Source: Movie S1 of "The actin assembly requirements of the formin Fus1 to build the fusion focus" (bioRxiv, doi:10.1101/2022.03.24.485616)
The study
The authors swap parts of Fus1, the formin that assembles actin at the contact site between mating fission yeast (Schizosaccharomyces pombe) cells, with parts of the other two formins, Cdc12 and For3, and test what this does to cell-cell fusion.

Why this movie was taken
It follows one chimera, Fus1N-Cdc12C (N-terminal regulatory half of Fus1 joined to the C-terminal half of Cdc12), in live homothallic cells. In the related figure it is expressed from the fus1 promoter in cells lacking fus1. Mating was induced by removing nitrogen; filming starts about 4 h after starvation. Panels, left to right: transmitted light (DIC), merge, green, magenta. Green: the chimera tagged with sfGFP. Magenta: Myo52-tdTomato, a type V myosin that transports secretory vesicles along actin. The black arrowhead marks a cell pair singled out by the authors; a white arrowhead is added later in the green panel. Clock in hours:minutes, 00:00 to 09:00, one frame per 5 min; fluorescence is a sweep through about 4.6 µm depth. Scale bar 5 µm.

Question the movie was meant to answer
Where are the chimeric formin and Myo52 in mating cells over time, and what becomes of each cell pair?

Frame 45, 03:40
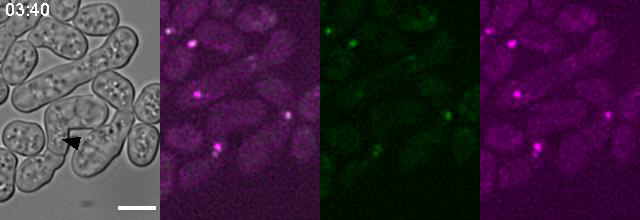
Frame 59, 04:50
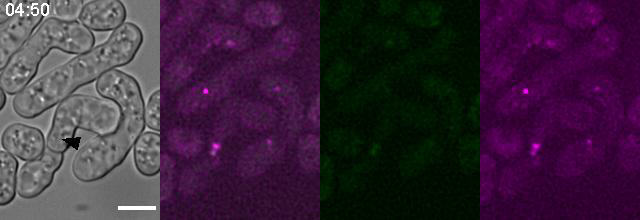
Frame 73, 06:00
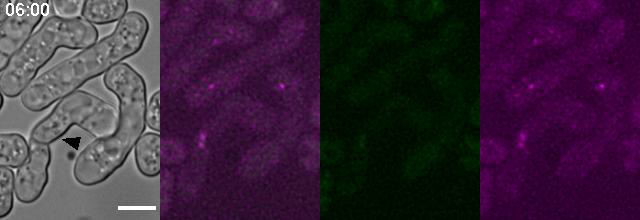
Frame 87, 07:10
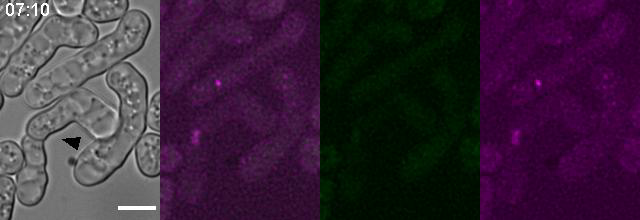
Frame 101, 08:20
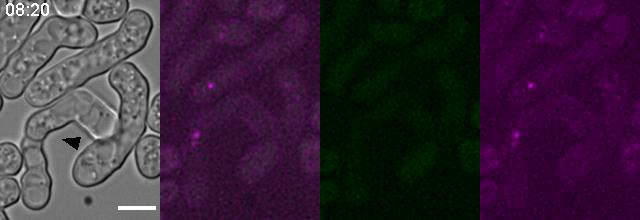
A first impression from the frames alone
A fusion focus that was single for hours splits in two along the mating axis and stays split over intact wall. Frames show one compact chimera/Myo52 spot from about 00:05 to 03:35. From 03:40 two chimera spots, and often two Myo52 spots, lie along the mating axis, with a wall line across the contact until 09:00. Known: in wild-type mating the partners' foci sit directly opposite each other before fusion. Inference: the partners may lose coalescence late rather than never achieving it, perhaps because Cdc12-type actin focuses poorly, because wall deposited between the tips pushes the foci apart, or because each focus detaches from its membrane. One pair cannot tell cause from consequence.

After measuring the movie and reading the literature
Unfused yeast pair's single focus becomes two
In the one mating yeast pair that failed to fuse (1 of 4 pairs in the movie), a spot of an engineered actin-building protein stayed single at the contact for hours, then became two along the mating axis, with reversals; the authors already flag the double spot, and a related paper reports similar late detachment with another engineered protein.

What could not be shown comes first: no label says which partner each dot belongs to, and the attempt to place the dots on either side of the wall gave conflicting answers. The rest concerns one pair.

When fission yeast mate, each partner builds an actin focus at the contact, and the two face each other while the wall is digested. Here a chimera carries the back half of Cdc12 in place of that of Fus1. Three of four pairs fuse, at about frames 43, 54 and 58; the arrowheaded one does not.

In that pair a compact spot of chimera and Myo52 appeared by about frame 3. Green, unclipped from about frame 20, showed two peaks in only 1 of 25 frames from 20 to 44, then in 4 of 8 (45-53), 11 of 14 (54-67) and 12 of 12 (68-79). Myo52 gave 0 of 25, 5 of 9, 3 of 14 and 11 of 12. The dots lay along the mating axis, 0.7-0.9 µm apart. Frames 47-48 went back to one spot. A stricter test found only two green doublets at 45-53 and none later; it missed a visible one, but it shows that many later frames are marginal. So the split is real around frames 45-51, and later frames are double or elongated with interruptions. It is neither sudden nor unbroken.

Among fusing pairs, D went the other way, with two peaks at frames 27-39 and mostly one afterwards before fusing; C had isolated double frames and B had none. None had a lasting late split.

The likeliest account is that opposed, unresolved foci drew back from the contact. The spots straddle the wall only if fluorescence is shifted 2-3 px against DIC; cell edges weakly support that shift, but pair C does not. Uncorrected, the lower dot sits at or just past the wall and only the upper one stands clear. Wall contrast rose before the split, yet separation did not follow it, so wall growth is a poor sole cause. Mechanism is untested.

The source paper already makes the double focus its point: failed pairs have two foci that 'failed to come together', with the arrowhead from 4 h. Figures 1 and 2 show stills and fusion percentages, not this time course. The nearest paper, PMC9671092, reports that foci of CRY2-driven Fus1 first sat at the contact, then detached in each partner of failed pairs. What remains is a detail: in this one pair, 'fail to coalesce' might be 'fail to stay at the contact'.

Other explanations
1. The foci were never joined and only became resolvable late (about 20%). For: Myo52 clipping; some green elongation before 45. This overlaps with the best explanation, since unresolved opposed foci cannot be told from coalesced ones. Against: green unclipped yet 0/8 double at frames 29-36 and 0/8 at 37-44.

2. New wall pushes the foci apart (about 10% as main cause). For: wall contrast rises from 8 (frames 30-33) to 24 (39-44) before the split, then 43 (61-66). Against: separation does not track it and reverses at 47-48. Contrast depends on focus and is not thickness.

3. Both dots in one partner, or one focus fragmenting (about 10-15%). For: uncorrected, the lower dot is on the wall line; pair C gives no support for the correction. Against: the authors state one focus in each partner; the lower dot is often 1 px beyond the wall even uncorrected.

4. Noise, bleaching or codec artefact (under 5% for frames 45-51). Two channels agree there. For later single frames it is a real concern.

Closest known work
Nearest: PMC9671092 (opened, passages read; figure and video not viewed). Fus1-deltaIDR-CRY2: 'in cell pairs that failed to fuse, foci initially positioned at the cell-cell contact detached and moved away in each partner cell' (Fig. 4A, Video S2), ascribed to excessive aggregation. Same: a self-associating Fus1 chimera, failed pairs, first at the contact, later apart. Different: CRY2 rather than Cdc12 C-terminus; those foci have very low Myo52, while here Myo52 is strong and also becomes double. What is left as new: only that the order appears in one Fus1N-Cdc12C pair, with reversals.

PMC5409535 (opened, passages read): rng8/rng9 deletions give multiple stable Myo52 dots at the shmoo tip; in acp2 deletion the focus is often detached from the tip. Different genotypes; multiple dots within a cell.

Dudin et al. 2015 (wild-type two-dot stage) is known only through citations; not opened.

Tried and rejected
Free-width 2D two-Gaussian fits often gave two components even in round or clipped spots, so dip tests, moment ratios and averages were preferred. Axial fits under about 4 px separation only describe a broad spot. The first dip test failed its positive control, frame 46, and was repeated with narrower averaging and a lower noise cut; both are reported, and the second threshold was chosen after seeing the first. Wall detection failed in frame 35. Frame 49 green was excluded from averages and dip tests because of the authors' arrowhead. Wall position in pairs B and D could not be measured. A clipping control crashed and was rerun. Green fading was not interpreted, as bleaching was not corrected.

